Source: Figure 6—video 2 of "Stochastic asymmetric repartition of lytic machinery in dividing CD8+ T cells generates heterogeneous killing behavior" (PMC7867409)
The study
The authors use imaging flow cytometry, confocal microscopy, live imaging and mathematical modelling to ask how human CD8+ T cells distribute the components of their killing machinery when they divide, and whether lytic granule content matters for killing.

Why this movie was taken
It is one of two live films following lytic granules through division in single cells. Human cytotoxic T lymphocytes (CTL), in expansion phase 5 days after restimulation, were electroporated with mRNA for mCherry-tagged granzyme B (red, marks lytic granules). From 18 h later they were filmed at 37°C and 5% CO2 on a laser scanning confocal microscope, in tile-scan mode to catch rare spontaneous divisions. Single panel; the grey background looks like transmitted light. The cyan signal is not explained for this movie; it is probably a DNA dye (Hoechst is used in related movies), but this is unsure. The methods give one image every 30 s over 5–6 h; this clip's time span is not stated, and many file frames are repeats. No clock or scale bar is visible in the frames supplied.

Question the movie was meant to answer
Where are the granzyme B granules in the cell before, during and after division, and how are they shared between the two daughter cells?

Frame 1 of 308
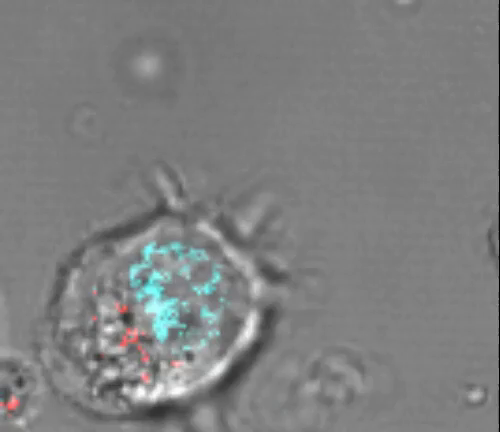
A human cytotoxic T lymphocyte kills by secreting lytic granules, modified lysosomes loaded with perforin and granzymes, at its contact with a target. In interphase T cells, dynein and kinesin carry these granules along microtubules radiating from the centrosome, so granules usually gather beside the nucleus. Mitosis dismantles that array to build a spindle, and the daughters must inherit a finite granule stock. The film asks whether that stock is shared evenly or by where granules happen to lie; an uneven split could leave sisters with different killing capacity.

This cell appears to be still in interphase, or at most very early in mitosis. The presumed DNA dye fills a broad, rounded, off-centre nucleus, patchily and with unlabelled areas that may be nucleoli, and shows no compact metaphase plate. The mCherry–granzyme B granules lie to one side, as a loose string of puncta along the nucleus and in the organelle-rich cytoplasm next to it, probably around the centrosome, which is unlabelled. The cell is already polarised in its contents, and it extends membrane projections mainly from the nuclear side, so its cortex is probably still active rather than smoothly rounded for division. No target contact is evident to explain the granule clustering. A neighbouring cell at the edge also carries granzyme B.

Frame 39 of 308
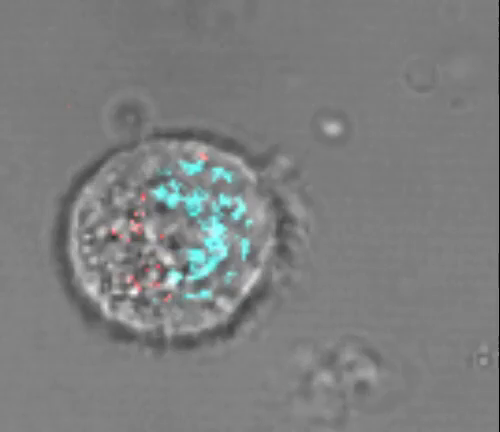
The T cell is entering mitosis. It first draws its projections into a single tapered tip on the nuclear side, then rounds into a near-sphere, leaving only a short ruffled patch there. In other animal cells, mitotic kinases drive rounding through RhoA and myosin II, which stiffen the cortex while internal pressure rises; that probably happens here. During rounding the presumed DNA almost leaves the optical slice and then returns, so the loosened cell probably rises or rolls. When it comes back, the DNA is in coarse, separate clumps in a loose arc, consistent with chromosomes condensing in prophase or prometaphase. No metaphase plate has formed, and nuclear envelope breakdown cannot be judged.

The granzyme B granules cluster along the nuclear flank at first, then appear as separate puncta through the cytoplasm on that side, with one now beyond the DNA. Loss of the interphase microtubule array could loosen them, but the rolling also brings a different level of the cell into view, so true dispersal is unproven. Because most still lie on one side, spindle orientation could strongly affect how they are shared.

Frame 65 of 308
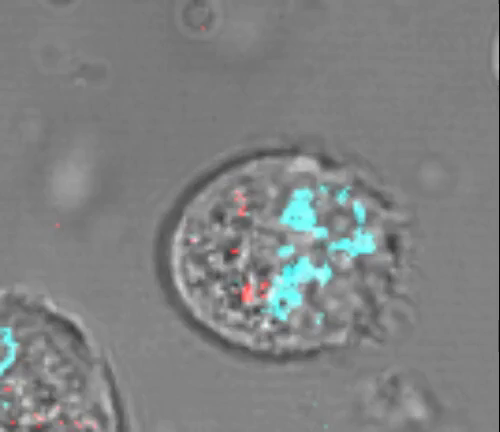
The T cell is still in early mitosis, gathering its chromosomes without yet aligning them. The scattered DNA clumps coalesce into fewer, thicker masses with clear gaps between them, consistent with late prophase or prometaphase, whereas a neighbouring T cell shows the rim-like DNA outline of an interphase nucleus. Merging could reflect condensation or chromosome capture by spindle microtubules, which are unlabelled; slice changes could contribute.

The granzyme B granules stay in the organelle-rich cytoplasm on the opposite side, shuffling between small clusters and single puncta without invading the chromosome region. This weakens my earlier suggestion that they were dispersing. An intact nuclear envelope could exclude them, as could membranes around a forming spindle, which keep organelles out in other dividing cells.

The cell also becomes slightly egg-shaped, its cortex ruffling more widely beside the chromosomes but staying smooth beside the granules. Cortical polarity therefore persists, probably through uneven actin activity, and rounding is not yet uniform.

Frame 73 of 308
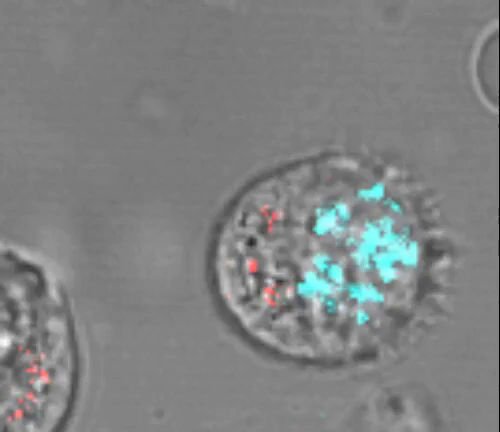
The T cell is still rearranging its chromosomes and has not built a metaphase plate. The DNA masses first link into branching arms, then separate again into several clumps, with the largest nearest the ruffled cortex. Back-and-forth change like this fits prometaphase, when spindle microtubules repeatedly capture and reposition chromosomes, although the spindle is unlabelled and tumbling through the optical slice could look similar. The merging I described earlier was therefore not steady progress toward alignment.

The granzyme B granules briefly form a curved string whose densest part meets one DNA arm, then sit as small separate groups farther from the chromosomes. That contact was brief, so stable attachment to chromosomes is unlikely. Nearly all stay on their original side, so confinement persists while local clustering remains dynamic.

The cortex beside the chromosomes now bears a fringe of spiky projections, and the cell shifts that way relative to nearby debris. Residual actin-driven motility could explain this, but passive drift could too.

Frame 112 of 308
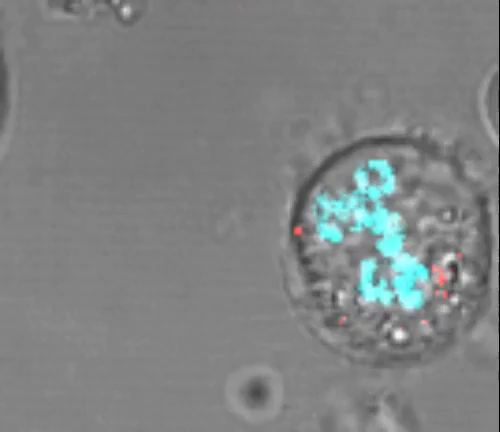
The T cell is now pulling most of its chromosomes toward a metaphase plate, but alignment is incomplete. Separate DNA masses join into a bar across the cell while one clump stays off to the original granule side; the bar then bends obliquely and meets that clump. Probably the spindle is still capturing late chromosomes while it rocks, although a tilting plate in one optical slice would also look like this.

The granzyme B granules no longer appear on one side only. Those on the original side fade until almost none are in view as the bar forms, then a new cluster emerges across the bar near one end, with single puncta elsewhere at the periphery. No granule is seen crossing, and the refractile organelles shift around the same end of the bar, so the cell or its cytoplasm has probably rotated through the slice rather than the granules being selectively transported. Both prospective daughters could now receive granules, but unevenly.

The spiky fringe shrinks and the cell becomes rounder, so cortical polarity is weakening as mitosis advances.

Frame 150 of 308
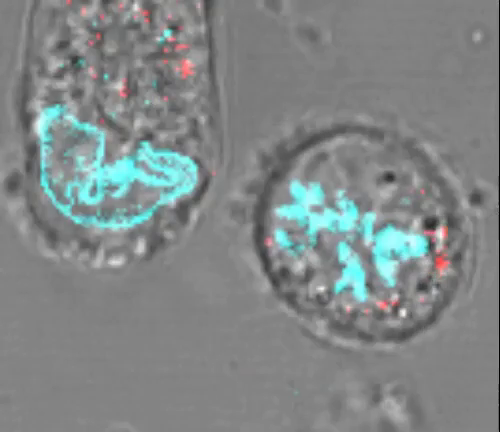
The dividing T cell remains in prometaphase, its chromosomes still failing to settle into a stable plate. They compact into a fairly continuous oblique bar, with only small outliers, then appear as branched clumps with gaps again. Continued attachment correction could explain this, as could a plate tilting through the optical slice; no sister sets separate.

The granzyme B granules stay at the cell's margin, outside the chromosome region. The main group moves from beside one end of the bar toward the cortex, smaller groups appear along the granular side, and a punctum persists near the opposite end. Spindle exclusion probably leaves them little other room, and their share may depend on where the furrow cuts. The ruffled fringe also persists, so cortical polarity has weakened less than I suggested.

An interphase T cell crawls in nucleus-first, with a ruffled front and granules scattered behind its folded nucleus. Our cell's initial asymmetry may therefore have been ordinary migratory polarity.

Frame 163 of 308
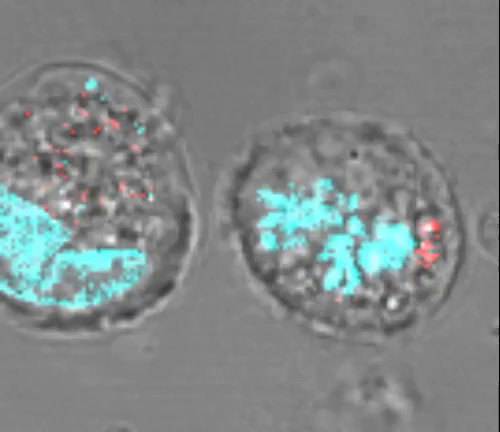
The T cell is still held in prometaphase, most likely because the spindle checkpoint is waiting for its remaining chromosomes to attach properly. The chromosomes draw closer, partly closing the gaps between clumps, but arms still jut from the bar and no sister sets separate.

The granzyme B granules now appear mainly as one compact cluster between one end of the chromosome bar and the cortex. It persists there while the smaller groups along the granular side dwindle and the punctum near the opposite end is lost from view. Granules may be gathering on remaining microtubules or packing into a pocket outside the spindle, but the others could simply have left the optical slice. If this bar becomes the plate, the cluster lies near the future furrow, so a small shift could send most of it to either daughter.

The cortical fringe largely recedes, although the cell becomes slightly oval. The neighbouring T cell shortens from its crawling shape yet keeps its folded interphase nucleus and scattered granules, suggesting a migratory pause rather than mitotic entry.

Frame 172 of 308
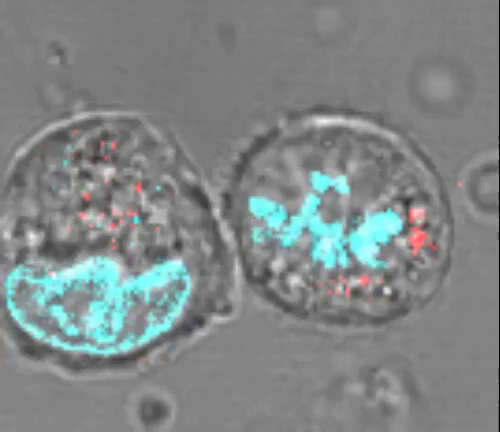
The T cell remains in prometaphase, still rearranging its chromosomes rather than holding an aligned plate. The bar opens into a bent, branched figure with a small gap enclosed by chromosome arms, and no sister sets separate. Chromosomes may be arranged around a tilted spindle, as in the prometaphase rings of other human cells, though a shifting optical slice could also produce this.

The main granzyme B cluster keeps its place between one end of the chromosomes and the cortex, while small puncta reappear among the organelles on the granular side. This weakens my suggestion that granules were gathering into one cluster; some had probably just left the slice. The cytoplasm across the chromosomes stays organelle-poor, so the stock remains lopsided.

The neighbouring T cell comes up against the dividing cell, which rounds again. Its granules lie mostly near the cleft of its folded nucleus, not at the contact, so there is no sign of an attack. The dividing cell's main cluster, on its far side, predates this contact.

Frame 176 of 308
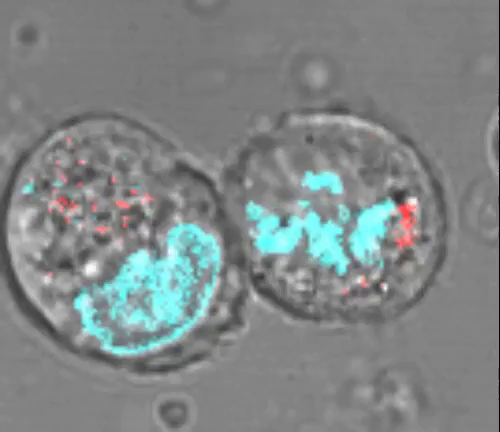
The T cell remains in prometaphase, with most chromosomes lying across its middle but at least one group not yet aligned. The arms that enclosed the small gap break apart, leaving three thick masses in a rough row and a smaller clump by itself on the organelle-poor side. That clump is far smaller than the row, so this is not anaphase. It may hold chromosomes still near a spindle pole, which would keep the checkpoint on, or its links to the row may have left the optical slice.

The main granzyme B cluster stays at the same end of the row, now elongated along the adjoining cytoplasm, while only a few puncta remain visible on the granular side. Its persistence through these chromosome rearrangements argues for a stable pocket outside the spindle.

The neighbouring T cell rounds up and its folded nucleus swings toward the dividing cell, leaving its granules mostly on the far side. Killing would normally bring granules to the contact, so this further weakens any case for an attack.

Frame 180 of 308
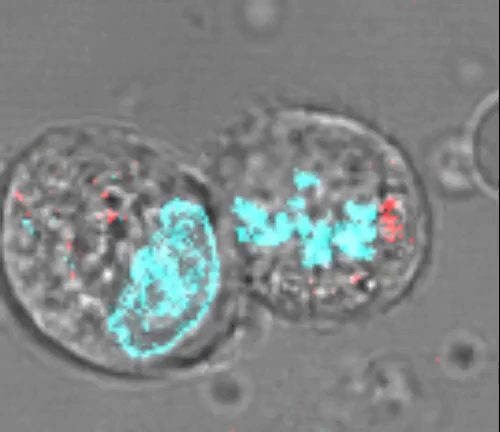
The T cell remains in prometaphase but is probably still bringing chromosomes in. The three masses draw together into a nearly continuous, ragged row, and the outlying clump looks smaller, with a short chain of DNA now leading from it toward the row. This fits a late group congressing along spindle microtubules and supports my idea that its links had partly left the optical slice, though a slight tilt could also produce it. No sister sets separate.

The main granzyme B cluster holds its place between the row's end and the cortex, with a few puncta on the granular side. The opposite cytoplasm now looks more textured, so its apparent lack of organelles may partly have reflected focus, but it still shows little granzyme B.

The neighbouring T cell's nucleus turns further, lying along the contact, while its granules stay behind it, some near the nuclear cleft and some at the far cortex. They still do not polarise toward the dividing cell.

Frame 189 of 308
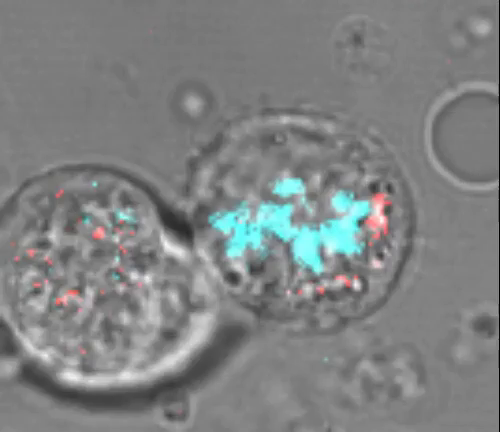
The T cell remains in prometaphase, and its outlying chromosome group has still not joined the others. That clump stays just off the row on the side poorer in granzyme B, no smaller than before, and the DNA chain leading from it is no longer clear, which weakens my reading that it was steadily congressing. The row also stays ragged, with arms jutting from both faces. Attachment is probably unfinished, which would keep the checkpoint on. Only two new images separate this from the last view, however, so the pause is short and is no sign of an abnormal delay. A tilted plate remains possible.

The main granzyme B cluster keeps its pocket at the row's end, while more puncta become visible in a string along the granular margin. Together they form a broken arc skirting the chromosomes, consistent with spindle exclusion. The extra puncta may have entered the slice rather than moved there.

The neighbouring T cell's nucleus shrinks from view and disappears without condensed chromosomes appearing, so the cell has probably rolled or shifted in depth. Its visible granules lie scattered, not focused on the contact.

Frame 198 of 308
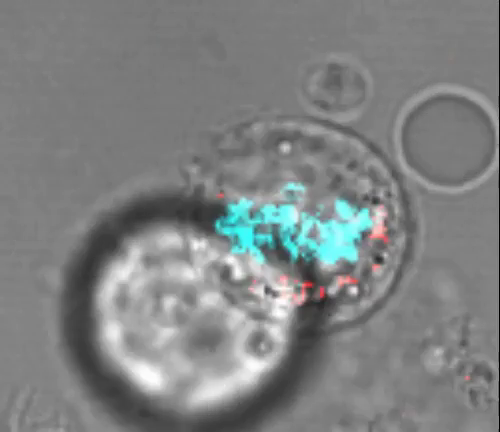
The T cell is now close to forming a metaphase plate: its chromosomes draw into a narrower, more compact band than at any point in its recent rearrangements. The outlying clump stays separate at first, then becomes smaller and hollow and nearly touches the band. It may finally be congressing, although leaving the optical slice would also shrink it. No sister sets separate yet. That does not show the checkpoint is still on, because cohesion must still be dissolved after the last attachments satisfy it.

The main granzyme B cluster keeps its pocket at one end of the band, and the string along the granular margin persists. A punctum also appears beside the opposite end and remains there. The arc still skirts the chromosomes, but puncta where the two cells overlap cannot be assigned with certainty.

The neighbouring T cell rounds and comes to overlap the dividing cell, probably lying over it. Its defocused outline and lost granule and DNA signals support my earlier reading of a shift in depth, so its granule polarity can no longer be judged.

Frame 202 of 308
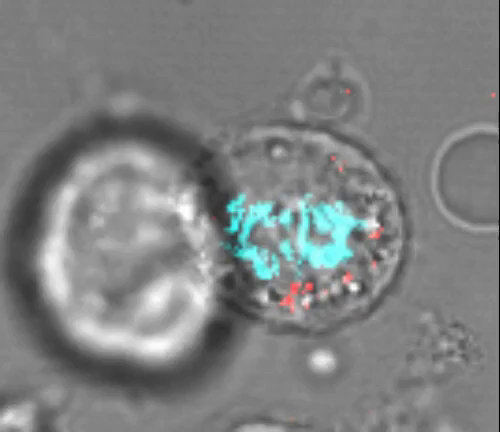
The T cell is most likely just entering anaphase. Within one image its compact band opens into two roughly parallel faces, joined by DNA arms around clear gaps, and the outlying clump is no longer separate. Sister sets that have begun to part while their trailing arms still touch would look like this; in the companion film of an even division, a metaphase plate goes through the same ladder-like stage as its sister sets start apart. A plate tilting in the slice remains possible, but the chromosomes had just drawn into their tightest band.

The neighbouring T cell slides sideways off the dividing cell, still touching it but blurred and probably higher. The granzyme B puncta along the granular margin stay behind, so most belong to the dividing cell.

These puncta now form the largest visible group, while the cluster at the chromosomes' end has shrunk, which weakens my view of that pocket as a stable main store. Two small puncta also appear near the cortex on the granule-poor side. If the two faces are sister sets, one is heading toward the granular margin and the other toward the granule-poor side, so the daughters would inherit very unequal shares. The cluster at the band's end lies near the future furrow and could go either way; one slice cannot measure the full stock.

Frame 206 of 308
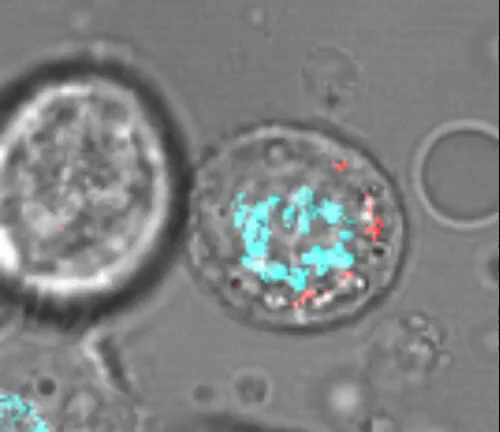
The T cell is in early anaphase, its sister chromosome sets moving apart and clearing a space between them. The two faces now bound a broad, broken ring, about a quarter wider across the former band. DNA stays continuous along the side facing the neighbouring cell, probably as trailing chromosome arms, which leave the equator last, and gaps open on the far side. A prometaphase ring seen partly end-on could resemble this, but widening along one axis from a narrow band fits sister separation better.

The granzyme B granules stay outside the ring: the group along the granular margin now lies behind one set, a small group remains behind the other, and the cluster beside the ring's open side lengthens and grows again. This fits exclusion from the spindle, which is unlabelled but probably spans the cleared space. The lengthened cluster lies between the two sets, near where a furrow would form, so its destination is undecided.

The neighbouring T cell moves off, leaving the dividing cell round and intact, with no granules gathered along the former contact.

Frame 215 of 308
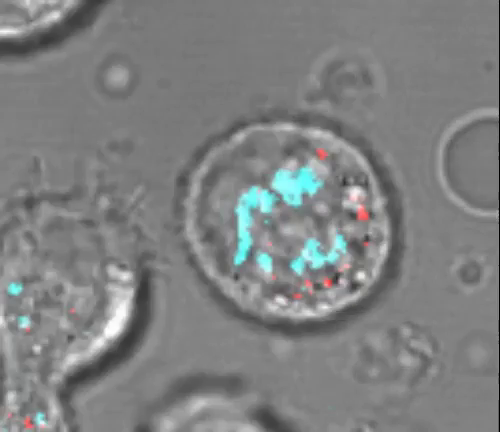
The T cell continues through anaphase, its sister chromosome sets now lying on opposite sides of a clear space. The ring opens into a C facing the granule cluster beside its open side, with two facing bars still linked by one long arm, and that link then breaks too. One set keeps the long curved arm, while the other looks smaller and broken up. The inequality probably comes from the division axis tilting, so that part of the second set leaves the optical slice. The cell is still round, which does not argue against anaphase: chromosomes can separate before the cell lengthens, as they do in the companion film of an even division.

The granzyme B granules largely keep to the periphery. The group along the granular margin, behind the smaller-looking set, briefly bunches, then scatters into small puncta, while the cluster by the open side, level with the clearing, becomes more compact. A single punctum stays behind the other set. Faint specks near the new gap hint that exclusion is not absolute, though they may be noise.

A different T cell arrives, its nucleus tapering into a narrow neck with granules behind it, as in squeezing during migration; most of its nucleus then leaves view.

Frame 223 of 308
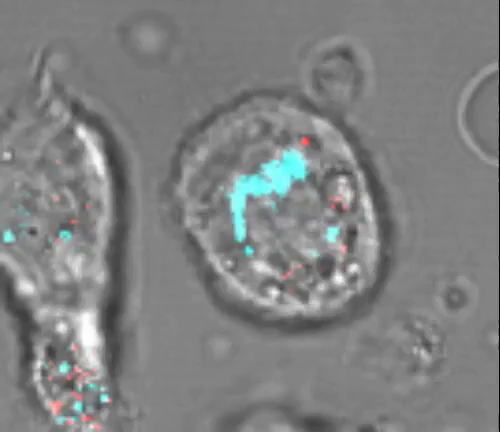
The T cell is still in anaphase, but only one of its sister chromosome sets now lies fully in the optical slice. That set shows as a bent, continuous bar with a trailing arm, while the set across the clearing breaks into specks and largely vanishes. The organelles sharpen at the same time, so the division axis has probably tilted and carried the second set out of focus; chromosomes rejoining the bar is much less likely once sisters have parted. The cell becomes egg-shaped with slight cortical roughness, perhaps as the spindle begins to lengthen, but no furrow forms.

The granzyme B granules remain outside the clearing, which the spindle probably still occupies. One punctum holds beyond the visible set, at the granule-poor end, while the other visible groups thin into small puncta among organelles. That thinning probably reflects the same tilt and not a loss of granules.

The neighbouring T cell rounds its front, then lengthens while granules stay packed in its narrow rear, as in migrating T cells. Presumed DNA dye also marks small, sometimes ring-like spots there, possibly vesicles, so isolated specks in the dividing cell need not be chromosomes.

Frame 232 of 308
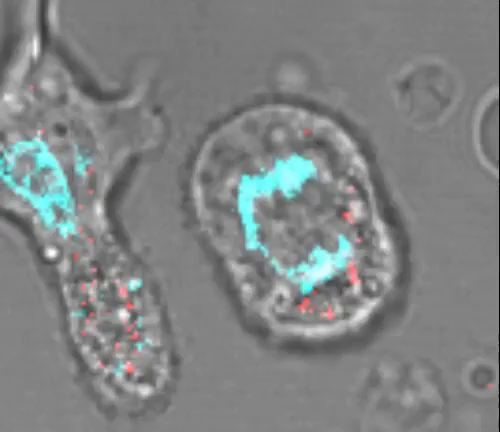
The T cell is in anaphase, with both sister chromosome sets in view again and the cell lengthening along the line between them. The second set grows from specks into a bar facing the first, most likely by returning to the optical slice. The two now lie roughly 40% farther apart than when both were last seen, at frame 215, and the cell has become oval along that axis, as expected when the spindle elongates. A long trailing arm and a thin DNA strand still link them on one side; arms that disentangle late would look like this. No furrow has formed.

Most visible granzyme B granules lie between the second set and the nearby cortex, with others along the flank and only one small punctum beyond the first set. As things stand, one daughter would receive most granules in this slice, but those on the flank lie close to where the furrow should form.

The neighbouring T cell's nucleus returns to view, tapering toward its neck. Its granules spread through the rear and in a line beside the nucleus, as new projections form at the front.

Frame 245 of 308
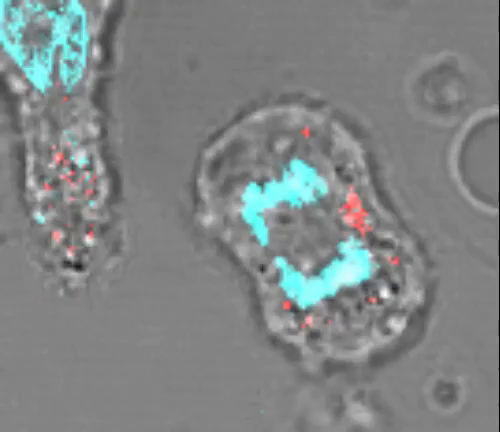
The T cell is in later anaphase and has begun cytokinesis. The DNA strand joining the two chromosome sets breaks, leaving sets of similar size with arms trailing toward each other, as the cell lengthens and its cortex pinches in on both flanks between them. In other animal cells, signals from the spindle midzone activate RhoA at the equator, and actin and myosin II contract there; that probably drives this furrow. The sets' spacing changes little, so much of their separation preceded the furrow.

The granzyme B granules form a dense cluster on one flank, almost level with the furrow, where only a few puncta were visible before; some probably came into the slice. Others lie behind the set in the organelle-rich half, and only one small group is visible beyond the opposite set. The equatorial cluster now holds well over a third of the visible signal and could go to either daughter or be divided, so my forecast that one would receive most was premature.

The neighbouring T cell withdraws, its nucleus leading, appearing lobed by the end, with granules mainly in its rear.

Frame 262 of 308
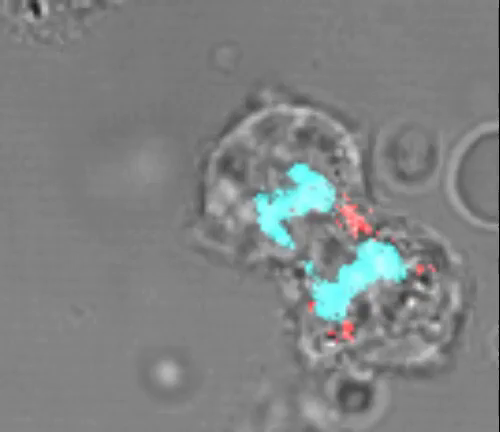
The T cell is in late anaphase, and its furrow is partitioning the cytoplasm into two unequally supplied daughters. The cortex folds in on both flanks, from a broad waist to sharp notches, probably as the actin–myosin ring tightens, but a wide cytoplasmic bridge remains. The chromosome sets move only slightly farther apart and become denser as the set in the organelle-rich half draws in its trailing arm, leaving a small DNA fragment at its tip. This may be a lagging chromosome end or a link outside the slice. The polar cortex roughens, which in other cells can release pressure during furrowing.

The main granzyme B cluster stays at the furrow on one flank, now spanning the notch between the two sets, so its fate is still open. A second group holds behind the organelle-rich daughter's chromosomes. The other daughter keeps a punctum near its pole through nearly the whole interval, missing only in the last image, so it has most likely slipped out of the slice. Away from the furrow, visible granules therefore strongly favour one daughter without leaving the other empty.

The neighbouring T cell crawls away, so close contact is not needed to keep this asymmetry.

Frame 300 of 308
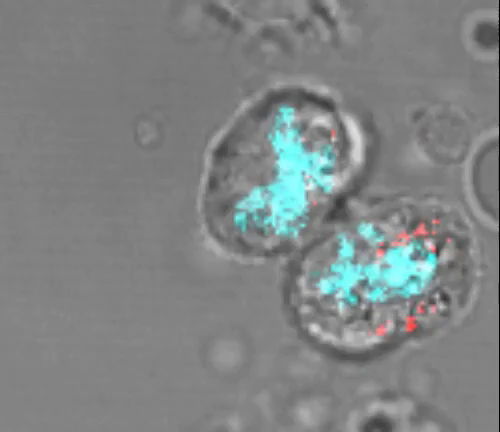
The dividing T cell has closed its furrow and become two daughters with very unequal visible granzyme B. As the bridge narrows, the granule cluster stretches across it, then parts: most ends up in the organelle-rich daughter, while only a small remnant and scattered specks remain in the other. The cluster's fate, open until now, was probably set by where the ring closed relative to it, though microtubule pulling could contribute. One slice cannot count the whole stock, and final abscission cannot be judged.

The daughters, still touching, become rounder and smoother as their compact chromosome masses turn broad and patchy. This suggests telophase decondensation, although focus could add to the patchiness. The DNA fragment I flagged rejoins its own set's arm, so it was probably not a lasting link between the daughters.

In the richer daughter, the granules loosen into puncta along both sides of the re-forming nucleus, perhaps as interphase microtubules regrow. They show no gathering at the sister contact.

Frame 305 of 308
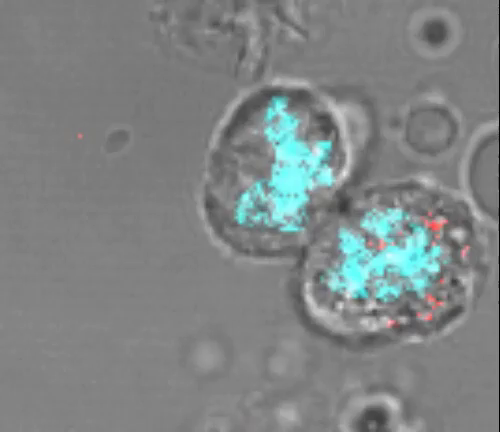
The two daughters are settling into separate cells, and the granzyme B asymmetry set at the furrow persists. The richer daughter holds all the granule signal visible in this slice. The few specks in its sister are no longer seen, but signal there has come and gone before, including a punctum repeatedly seen near its pole, so the sister is probably granule-poor and not empty. Some isolated specks may still be noise, as one outside any cell suggests.

In the richer daughter, granules that flanked the DNA now lie mostly in an arc on the side away from the sister, with a small group in a gap between DNA lobes. This happens within a single image step, so a small roll of the cell explains it more easily than transport, although regrowing microtubules could be drawing them toward a centrosome left near the former spindle pole. Its DNA broadens into a patchy, lobed mass that now covers about the same area as its sister's, which had broadened earlier. Both sisters are therefore decondensing to a similar extent, consistent with nuclear re-formation. The cells remain in contact, so abscission is still unresolved.

